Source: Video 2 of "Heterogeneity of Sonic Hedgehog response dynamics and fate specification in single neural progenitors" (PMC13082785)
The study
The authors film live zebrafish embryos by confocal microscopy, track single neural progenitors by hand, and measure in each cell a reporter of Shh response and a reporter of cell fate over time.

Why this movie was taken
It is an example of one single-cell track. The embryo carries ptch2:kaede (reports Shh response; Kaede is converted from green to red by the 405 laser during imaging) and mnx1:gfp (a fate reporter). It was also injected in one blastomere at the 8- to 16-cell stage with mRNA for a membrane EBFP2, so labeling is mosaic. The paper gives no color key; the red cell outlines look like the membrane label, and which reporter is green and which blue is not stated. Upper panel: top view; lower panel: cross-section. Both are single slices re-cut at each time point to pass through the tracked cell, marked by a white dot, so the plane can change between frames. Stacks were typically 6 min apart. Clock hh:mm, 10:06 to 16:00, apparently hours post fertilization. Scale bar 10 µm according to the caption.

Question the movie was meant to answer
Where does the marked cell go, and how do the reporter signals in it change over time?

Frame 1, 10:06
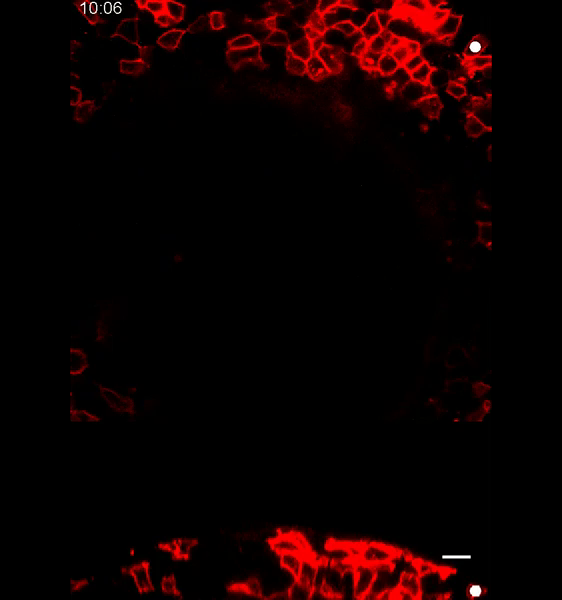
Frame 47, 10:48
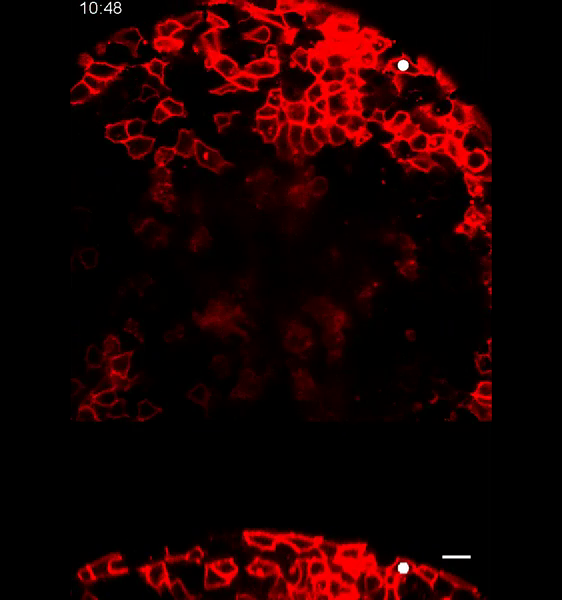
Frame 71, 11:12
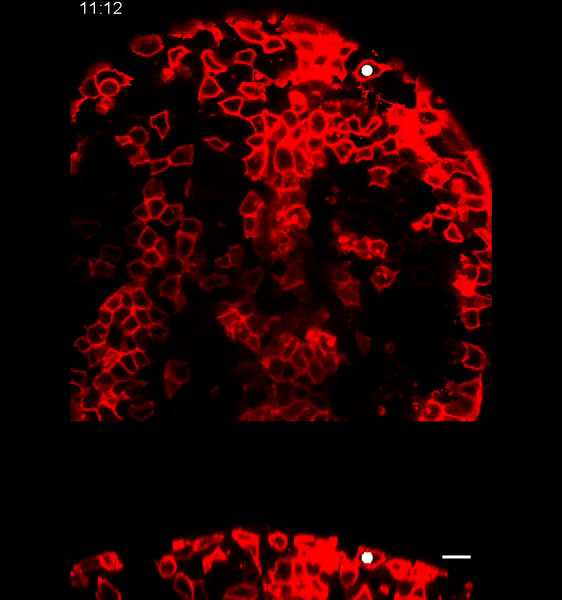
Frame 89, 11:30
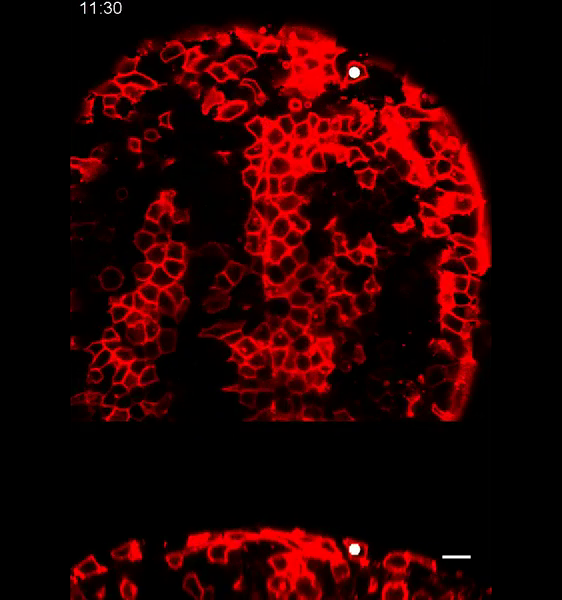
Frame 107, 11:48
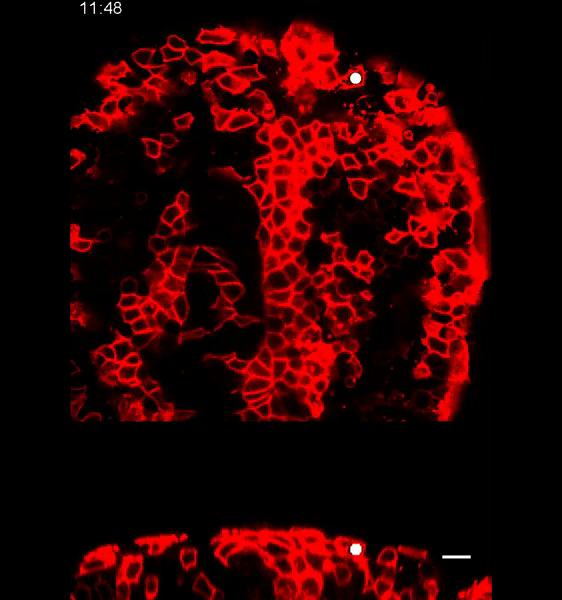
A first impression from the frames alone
A laterally starting cell ends ventrally, possibly passing beneath a neighbour cluster that started nearer the midline. Seen: the cell starts at the lateral edge of the imaged dome, with a bright labelled cluster between it and the crest until about 12:30. It ends in the ventrolateral keel, while a large labelled block lies dorsal to it and across toward the other side. Established: in zebrafish, medial plate cells generally end ventral and lateral cells dorsal. Inference: if the dorsal block comes from that cluster, the medial-to-ventral order was inverted locally, and the cell came closer to the Shh source than its starting position predicts. The cluster was not tracked into the block, it may include superficial covering cells, and the labelled profile just medial to the dot could be its descendant instead. The full plate width is outside the field, so the cell may be only moderately lateral.

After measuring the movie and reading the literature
Lateral cell ends ventrally; neighbour crossing unresolved
One future motor neuron progenitor travels from the side of the neural plate to the lower side of the forming neural tube, and deep labelled neighbours keep their order, but whether shallow cells nearer the midline end up above it cannot be settled from this movie.

The limits come first. Only 1 cell in 1 movie is tracked. Neighbours could be followed only by optical flow in slices re-cut at each time, and flow misplaces the known cell by 3-20 px. Tracking the neighbours in raw stacks, the test the claim needs, could not be run. The result is therefore "cannot tell" on inversion.

What is seen is plain. The cell begins near the right edge of the imaged dome, moves smoothly toward the midline and ends low on the side of the keel, from about 110 px lateral at 11:30 to 25 px at 16:00. The source caption already says so and calls it a motor neuron progenitor.

The reader proposed that it dived under neighbours that began nearer the midline. Part of that look comes from a flat labelled profile lying over the cell at about 12:24 to 13:24, with a separate layer over the keel later. I infer enveloping layer; the neural plate is known to slide beneath it.

Depth matters for the rest. Deep labelled pixels medial to the cell behave as expected: across five start times 4 of 157 end clearly dorsal to it and none reaches the dorsal block. Deep lateral pixels end dorsal in 37 of 53 from 13:24, fewer from earlier starts. My first test looked only at this layer.

The shallow layer goes the other way by one method: 21 of 46 medial pixels from 12:30, and 25 of 28 from 13:24, end dorsal to the cell, though only 2 and 8 of these lie in the block. A second method gives 3 of 43 over four starts. Very few shallow pixels are recovered as a covering layer, so this test mixes skin and neural cells and decides nothing.

Traced back, the block lies mainly at or across the midline: 11 of 104 consistent pixels are on the cell's own side at 12:30. Yet 77 of those 104 were no farther from the midline than the cell, which fits the reader's idea if the two sides are compared and if they converge alike, which I could not test. The bright cluster also straddles the midline at 12:06.

The image width and embryo curvature suggest the bar is 20 µm, not 10. On that scale the cell starts farther out than the average anterior motor neuron progenitor in Fig 6B, in another embryo.

All seven figures and the checklist were opened; none tests this. The nearest work already allows local exchange: 12 of 53 neighbour pairs separate within about an hour. The path is reported. Deep order looks ordinary. Shallow order is unresolved.

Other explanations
1. Real order change: shallow cells nearer the midline, including midline-straddling cluster cells, end dorsal to the tracked cell. For: shallow medial pixels and absolute distances of block pixels above. Against: ILK puts only 3 of 43 shallow medial pixels dorsal, 0 of 163 block pixels come from the dot's side, and the shallow set includes covering cells. About 25%; could be shallow-over-deep layering rather than active crossing.

2. Midline-crossing divisions place labelled daughters on the other side and in the block. For: known (PMC2791883). Against: no division was resolved here. Contributor to either reading, about 15%.

3. Left-right asymmetry: the left plate converges on another schedule, so absolute distances on the two sides do not compare. For: midline known only to about 10 px and the section tilts. Not tested. Contributor, about 20%.

4. Dot switched cells in the saturated cluster (frames 131-179). For: outline is lost there. Against: smooth path. About 5%.

5. Covering layer alone gives the look of passing beneath. For: flat profile at frames 143-203, separate layer later. Against: shallow seeds were not recovered as a covering layer by flow. Part of the best explanation. Contributors overlap and do not sum to 100%.

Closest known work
Nearest: PMC6372647 (passages opened): conveyor-belt movement, medial cells internalise while lateral ones still converge beneath EVL cells. Same geometry; hindbrain, no fate tracks.
PMC12509490 (passages opened): 41 of 53 neighbour pairs (77%) stay together for about 1 h, 12 of 53 are separated by an intercalating cell; plate slides under a stationary EVL. So some local exchange is already normal.
PMC2791883 (passages opened): crossing divisions.
PMC13082785 (source, opened): positional noise and sorting, no neighbour comparison.
PMC4022452, PMC10659374: abstracts only. Xiong 2013 not returned by search and not read.
Left as new: nothing shown. Only the unresolved question whether shallow medial cells ended dorsal to this one cell.

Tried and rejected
First forward test sampled only 16-32 px below the surface and so left out the shallow layer that mattered; rerun with shallow seeds and the earlier claim that same-side order is kept was narrowed to deep pixels. Shallow result not used as proof of inversion because few seeds end as a covering layer. ILK as a second method: few consistent seeds, errors to 20 px. Starts at 89 and 125: 33 and 64 of 265 block pixels survive. Spearman with final distance from a point (0.93-0.99) discarded as partly circular. Top-view following: saturated and grazing. Midline before 11:30 not located.

